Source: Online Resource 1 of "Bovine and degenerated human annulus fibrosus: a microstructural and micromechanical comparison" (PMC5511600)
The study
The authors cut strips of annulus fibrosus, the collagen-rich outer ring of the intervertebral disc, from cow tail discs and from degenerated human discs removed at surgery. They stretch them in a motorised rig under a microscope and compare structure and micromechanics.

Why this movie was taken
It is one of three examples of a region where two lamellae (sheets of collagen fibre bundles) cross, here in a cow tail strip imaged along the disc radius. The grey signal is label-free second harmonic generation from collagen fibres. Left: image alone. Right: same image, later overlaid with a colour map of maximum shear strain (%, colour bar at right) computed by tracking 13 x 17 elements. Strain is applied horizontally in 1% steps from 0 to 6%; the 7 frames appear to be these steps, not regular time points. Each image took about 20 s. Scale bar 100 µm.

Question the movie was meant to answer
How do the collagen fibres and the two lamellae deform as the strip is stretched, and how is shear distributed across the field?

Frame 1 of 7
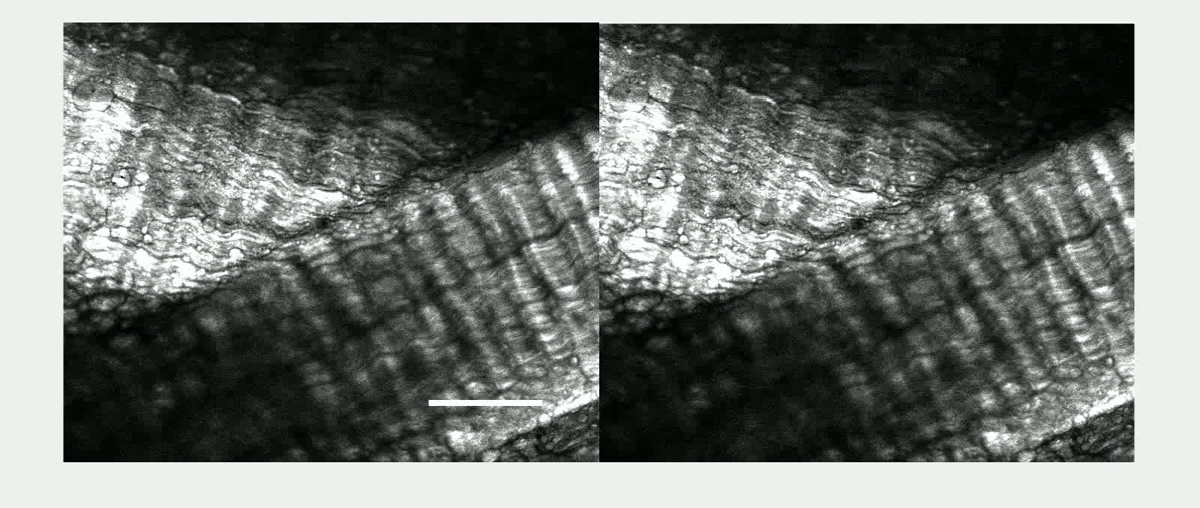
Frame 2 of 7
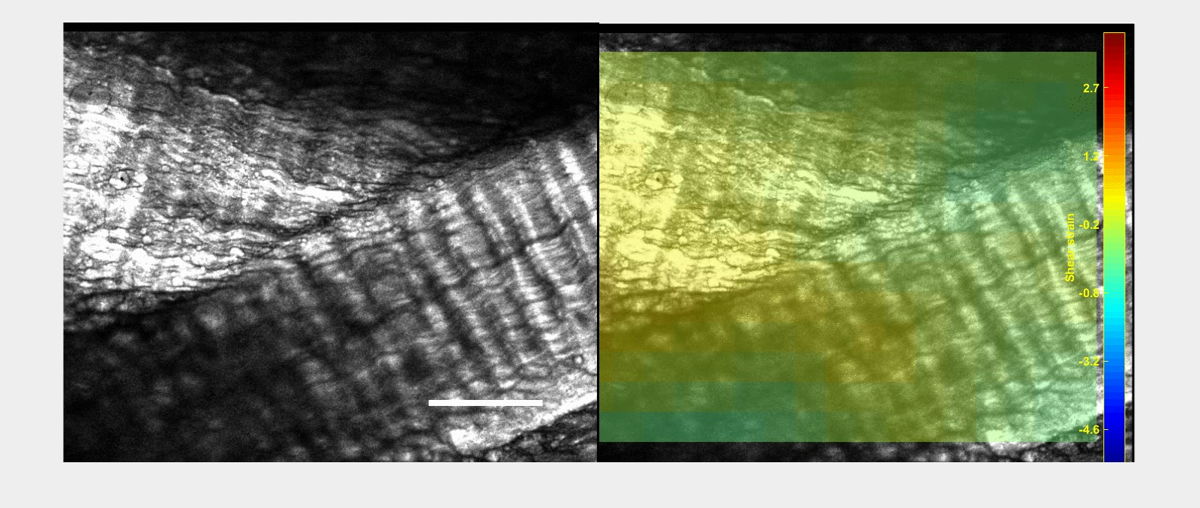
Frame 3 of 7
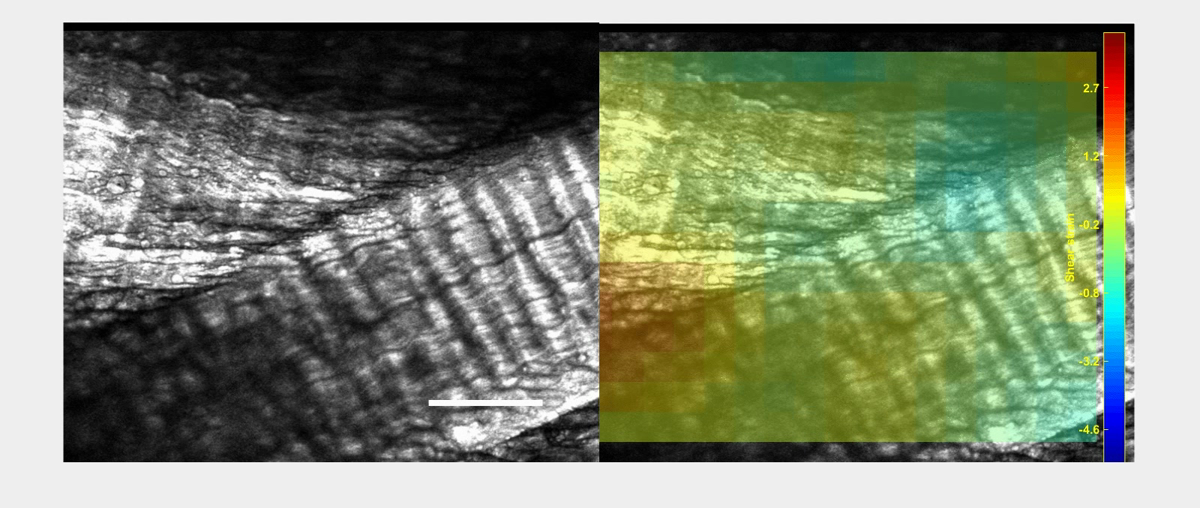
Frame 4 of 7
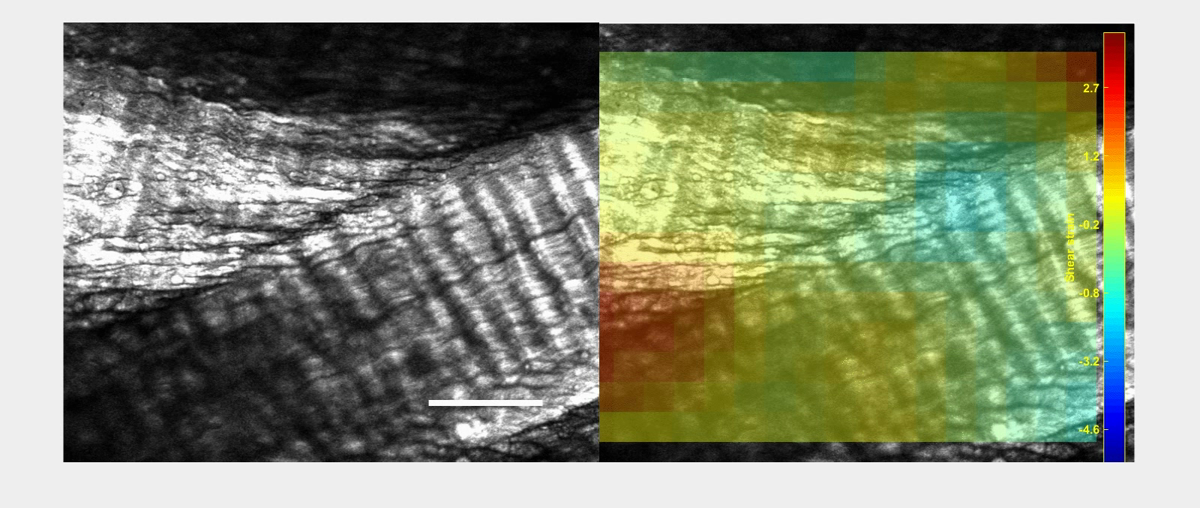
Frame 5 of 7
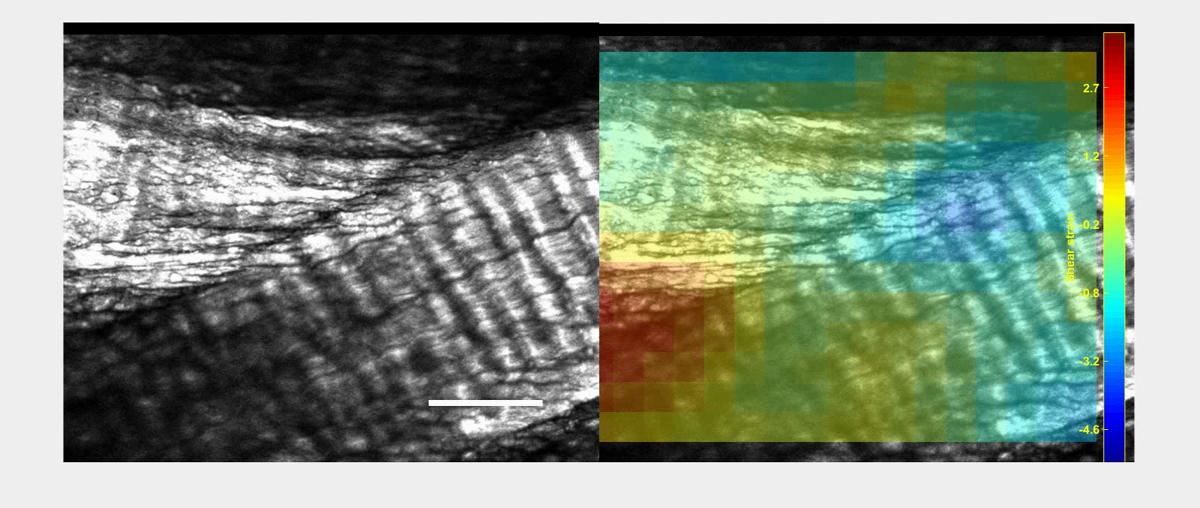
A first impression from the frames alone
Upper lamella fibres turn several times further than its measured stretching and narrowing predict. The average fibre course goes from about 17 degrees to within about a degree of the pull. If fibres moved affinely with about 4% extension and 11-14% narrowing, 17 degrees should fall only to about 14 degrees. The remaining rotation of roughly 13 degrees needs another source: swinging of the lamella as a tapering wedge (its outer boundary also flattens), bundles turning within a softer matrix, loss of crimp that biased the starting angle, or a differently oriented fibre layer entering focus. Each means the fibres do not follow the affine kinematics assumed in many fibre-reinforced tissue models.

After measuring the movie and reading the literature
Disc fibres turn mostly with the surrounding tissue
In one stretched strip of cow disc the collagen fibres of one layer turn about 13 degrees into line with the pull; by the end most of this average turn is the layer itself shearing and rotating, but early in the stretch, and in the middle of the layer, the fibres turn measurably more than the tissue around them, while the fibre waves are being pulled out.

When this cow-tail strip is stretched, the fibres of the upper lamella swing into line with the pull. I confirm it: their mean direction goes from 12.8 to -0.8 degrees, and from 19.7 to -0.4 in the middle third, fastest in the first step. The tissue lengthens 3.8% and narrows 11%, which alone would leave about 11 degrees. The first reader's arithmetic is right.

It is not a full test of affine motion, because it leaves out shear and rotation, both large here (rigid rotation -5.7 degrees over 158 points). Warping the first image with the tracked displacement field takes the mean to 1.7 degrees against -0.3 measured at 6%. So about 11 of 13 degrees of the final average turn is the lamella itself moving as a wedge, and 39 of 48 blocks are better predicted with tissue motion than without. "Several times further" does not hold once the whole deformation is used.

The counts also go against a purely tissue-driven account. Only 10 of 48 blocks agree within 2 degrees, against 28 of 49 in a null sequence carried by the same field. The lamella mean runs ahead of the tissue by 2.0-3.4 degrees in 6 of 6 steps; after 1% strain tissue motion supplies only about 1.8 of 4.6 degrees. The middle third runs ahead by 5.3-7.5 degrees in 6 of 6 steps, where the null gives 0.6 or less. By blocks the excess is clear at 1% and not at 6%. So the fibres here are not strictly affine, and the reader's interpretation is partly supported, with a much smaller excess than claimed.

The cause of the excess is untested. Its early arrival fits crimp opening: tortuosity falls from 1.07 to 1.016, against 1.04 from tissue motion alone. But long chords that average crimp still differ by 5.7 degrees, so bundles turning in the matrix remain possible. A shift of optical plane cannot be excluded without z-stacks, though the excess exists at 1% while image correlation is still 0.93.

It is one lamella in one sample. Neither other movie is a clean repeat: the human one exceeds prediction in 4 of 4 quadrants but through a new oblique texture; the one well-oriented quadrant of the other cow movie is affine.

The authors already describe crimp straightening here "facilitating the large reorientation of the lamellae"; the figures viewed (2, 3, 5, 6, 7) plot no fibre angle or rotation. The same warp test in skin found less realignment than affine. What is new is the measured split.

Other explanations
1. Bundles turning within a softer matrix as main source of the excess, about 25%. For: middle-third excess in 6 of 6 steps, far above the null, surviving long chords. Against: most of it appears in the first 1% and then stays at 5-7 deg, as expected of crimp opening. Shrinking the flow window from 16 to 4 px cuts it from 7.0 to 3.2 deg, but that flow overfits.
2. Another fibre layer entering focus as main source of the excess, about 20%. For: single optical section, 7.2 um depth of field; correlation of warped frame 1 with frame 7 falls to 0.60, 0.42 on the right. Against: at 1% correlation is still 0.93 while the middle third is already 5.3 deg off; step-to-step 0.91-0.95; landmarks persist. Untested without z-stacks.
3. Measurement artefact, under 5%. Against: controls; 1, 1.5 and 2.5 px filters agree within 4 deg at the start and 0.2 at the end. For: the 4 px filter disagrees in frame 1 (-3.8 deg) because of crimp bands on the left. Saturation 1.4-3.1% with no trend.

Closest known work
Nearest: PMC5511600 (source, opened): same sample; large reorientation and crimp straightening described in words. Left as new: the measured split between tissue motion and a fibre excess.
PMC7966723 (opened, passages): mouse skin SHG, the same warp test; skin realigns LESS than affine, here the fibres turn more. It cites affine kinematics in tendon, pericardium and valve.
PMC10718642 (opened, passages): rat annulus under compression; fibril rotation and uncrimping that the authors cannot separate; no local displacement field.
PMC8546211 (opened, passages): tendon model of non-affine decrimping; theory.
PMC7105449 (opened, passages): cites Guerin and Elliott 2006 on annulus fibre reorientation under tension. I did not open that paper or Vergari 2016, so this test may exist there.

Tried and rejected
My first reading, that the tissue field fully predicts the fibre angles, was narrowed: it holds within 2 deg for the lamella mean only at 5-6% strain, not at 1-4%, not in the middle third and not block by block. Dense TV-L1 flow gave no output, replaced by block matching. Fixed boxes replaced by regions moving with the tissue. Small-window flow not used as proof because its warped image is torn. The lower lamella was unusable as an orientation control (crimp bands dominate); its tissue rotation is -0.5 to -2.2 deg. Searches 22-24, 27-28 and 32-34 showed no open paper with this test in stretched annulus.

